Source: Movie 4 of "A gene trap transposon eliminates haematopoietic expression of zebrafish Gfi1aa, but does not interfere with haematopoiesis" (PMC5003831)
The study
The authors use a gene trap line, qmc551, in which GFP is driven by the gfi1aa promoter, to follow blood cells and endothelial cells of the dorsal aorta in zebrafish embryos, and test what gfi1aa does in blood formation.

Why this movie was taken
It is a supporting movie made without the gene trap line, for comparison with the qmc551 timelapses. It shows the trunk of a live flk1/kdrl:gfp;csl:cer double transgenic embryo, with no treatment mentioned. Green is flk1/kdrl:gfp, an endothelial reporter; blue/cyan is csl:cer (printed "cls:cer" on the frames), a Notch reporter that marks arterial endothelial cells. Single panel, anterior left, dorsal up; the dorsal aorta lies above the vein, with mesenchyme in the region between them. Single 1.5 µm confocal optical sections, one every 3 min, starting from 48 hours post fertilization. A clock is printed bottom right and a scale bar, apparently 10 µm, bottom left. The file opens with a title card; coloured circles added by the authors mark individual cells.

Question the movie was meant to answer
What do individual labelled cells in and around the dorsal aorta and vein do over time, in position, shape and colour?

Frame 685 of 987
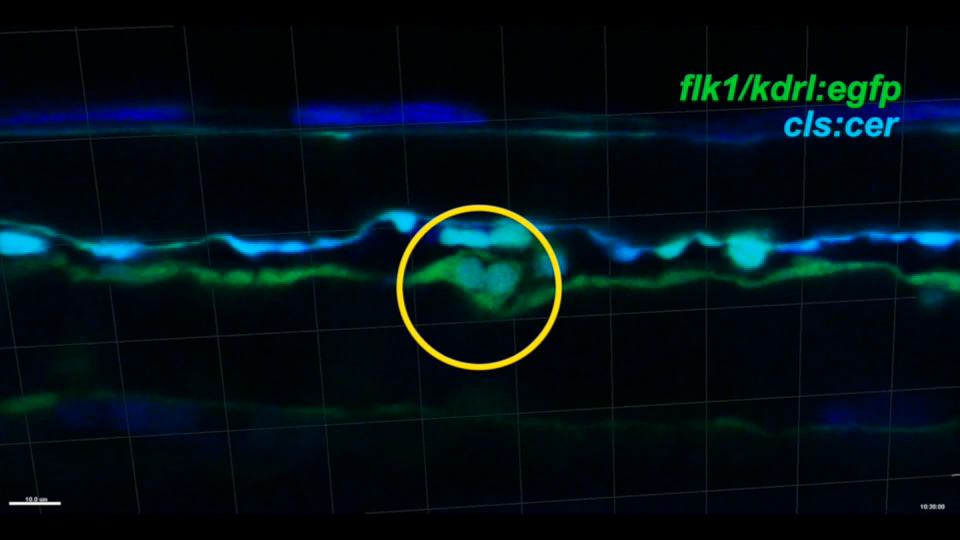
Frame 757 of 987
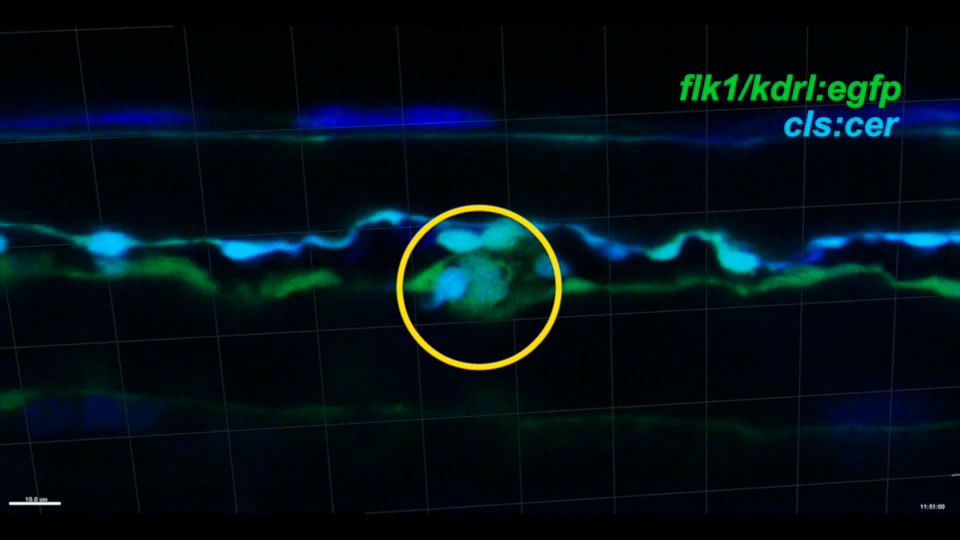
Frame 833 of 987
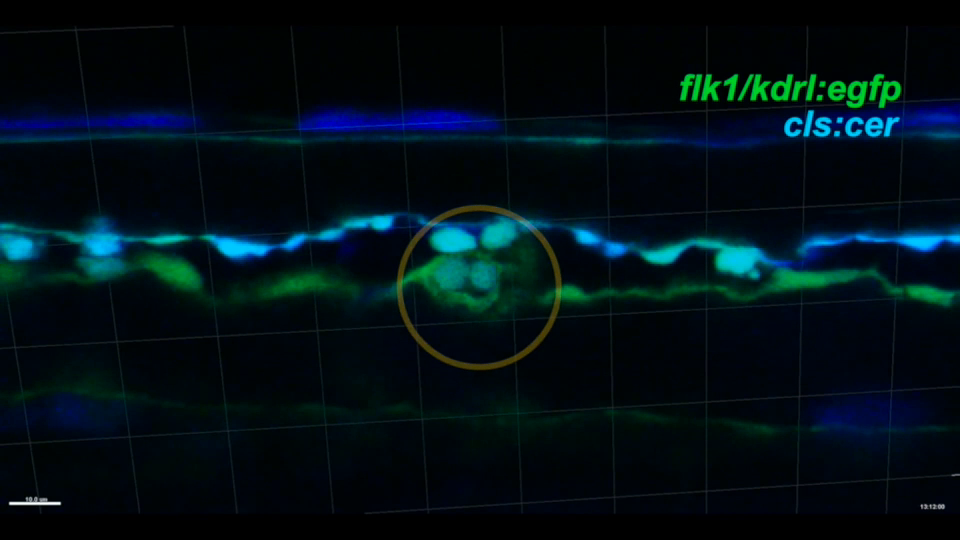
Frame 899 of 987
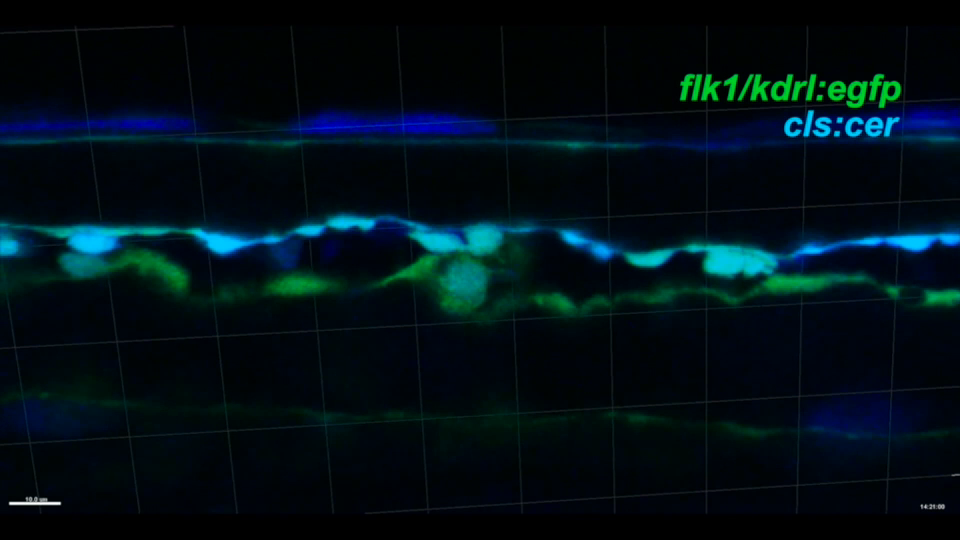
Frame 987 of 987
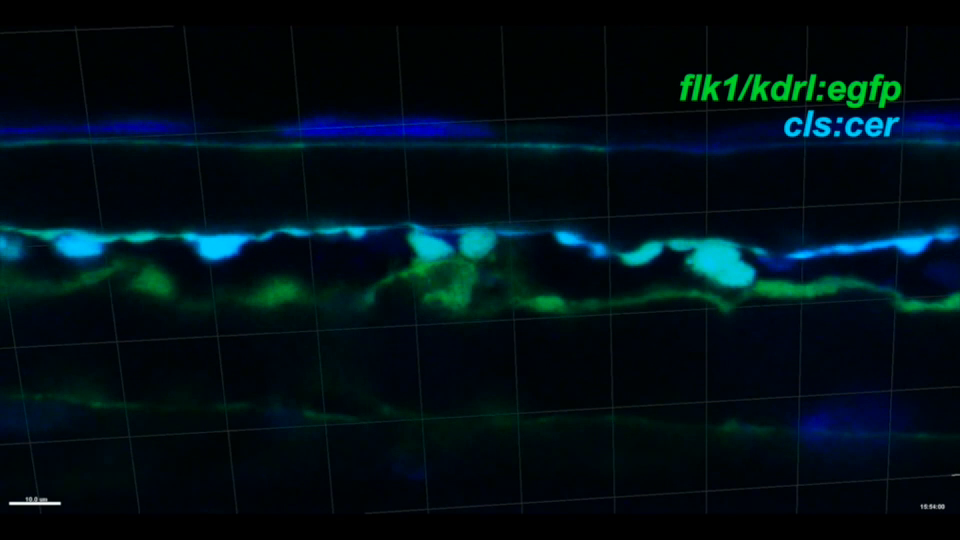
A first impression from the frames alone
Three cells pass out at the same edge of the cup, suggesting a persistent exit gate into the vein. Seen: the Notch-bright visitor lies outside the anterior ventral edge at about 11 h 54 min and appears on the lumen side minutes later. The two daughters appear outside the same place at about 15 h 27 min and 15 h 48 min. Inference: a pre-existing pore, weak junction or retained gap is reused about four hours apart, instead of each cell opening the wall anew. The anterior side is also downstream in the vein, so flow could set the polarity.

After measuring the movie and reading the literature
Cells repeatedly leave a vein pocket's downstream side
In one zebrafish embryo, blood cells held in a pocket of vein wall came out four times at the same downstream corner over about four hours, once apparently popping back in, and in the imaged plane the wall mostly looked closed between the later exits.

What cannot be tested comes first: this is one optical plane through one pocket in one embryo, without a junction marker, blood tracer or flow control. Any mechanism is therefore inference.

Newborn blood cells that leave the aortic floor must cross the vein wall to reach the circulation. Here some are held in a pocket of venous endothelium, and the first reader proposed that three leave by one lasting gate. The observation holds. I examined every new timepoint from frame 681 and measured cell positions. A cell divides in the pocket and a Notch-bright visitor later appears beside the pair. The visitor emerges under the anterior hinge at 11:51-11:57; daughter-like cells emerge there at 15:27 and 15:48, leaving an empty pocket. A fourth event was missed: at 14:39-14:42 a cell sits outside a C-shaped cup, and at 14:45 two cells are again at or in it. A swap with a hidden cell is possible; out and back is simpler. So 4 of 4 in-plane emergences share one edge within about 3 um, though they are not four independent cells.

'Persistent gap' is too simple. Wall-coloured signal spans most of the exit sector in 39 of 42 timepoints between the later events and in 0 of 14 during events. The cleanest pair is the last cell ringed by wall at 15:39-15:42 and the empty, anteriorly open cup at 15:51-15:54, though the final frame is only partly open. Against closing, only 3 of 13 timepoints pass after the visitor left and 6 of 19 before. Cells on the rim may hide wall, or the door may have stood open then. The visitor also faded in from another plane, so a further opening may exist.

Flow may explain the side. Anterior is downstream in this vein (established knowledge), and a lone cell crossing the roof elsewhere also came out anteriorly and lingered there. Anterior polarity need not be special to the pocket.

None of four other movies opened shows a comparable pocket. The source legend already says cells were trapped in a pocket and eventually left; Fig. 1 does not show it, and the images of Fig. S2 could not be opened. The nearest paper opened shows one neutrophil preparing an endothelial site for the next. What is left as new is the shared exit edge, the apparent return and the apparent closing in this pocket: a modest new case, mechanism unresolved. A 3D junction reporter with blood tracer would decide between a flap and an open mouth.

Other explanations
1. Cup open to the vein throughout, out of plane or intermittently in plane; cells roll out when they fit (about 25%). For: visitor's out-of-plane arrival, apparent return at 14:45, low wall scores at 701-755 (6/19) and 765-799 (3/13). Against: 39 of 42 later between-event timepoints show wall, but in this plane only.
2. Each cell opens the wall anew, flow and geometry always directing it downstream (about 15%). For: the lone green-circled cell also came out and drifted to the anterior side, and the roof then looked continuous (1 of 1); a wall that closes between exits fits this too. Against: the tight position, which could also follow from pocket shape.
3. Cells slide in z or stay in a thin unlabelled pouch (about 5%). For: the visitor is outside at two successive timepoints although a free cell should be swept off. Against: the cells disappear, and the authors say they joined the circulation.
4. Drift, duplicate or blended frames (<2%). Slow x drift of about 20 px over the exits, against 30-40 px jumps of single cells in 3 min.

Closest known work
Nearest opened: PMC10407253: primary neutrophils make an endothelial hotspot that helps secondary neutrophils cross. Same: one site serves successive cells. Different: cultured human endothelium, inflammation, cells leaving blood. 
PMC5003831 (opened): same movie; trapping and exit reported, not the shared site.
PMC9827561, PMC8437435 (abstracts only): transmigration hotspots. 
PMC11294460 (abstract only): multicellular junctions as preferred portals into lymphatics; closest in direction.
PMC11136496 (passages): post-EHT cells pass through the underlying vein wall; no exit site described there.
PMC11366026 (passages): CHT endothelial pockets shelter HSPCs from flow; no gate described there.
Left as new: in one venous pocket under the aorta, four emergences at one downstream edge, one apparent return, and apparent closing between the later ones. Eight searches found no report of this.

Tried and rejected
Polar kymograph of the wall: the cells' own green masks the rim. Column profiles through the gate: confounded likewise. Replaced by ray profiles at selected frames and a colour-based wall score at every timepoint, which is still partly masked by cells. CHT cup of Movie 6A: too crowded to count exits. Movie 3B: no pocket seen. A clustering statistic was not pressed because events share cells and only the lumen-facing arc is available.

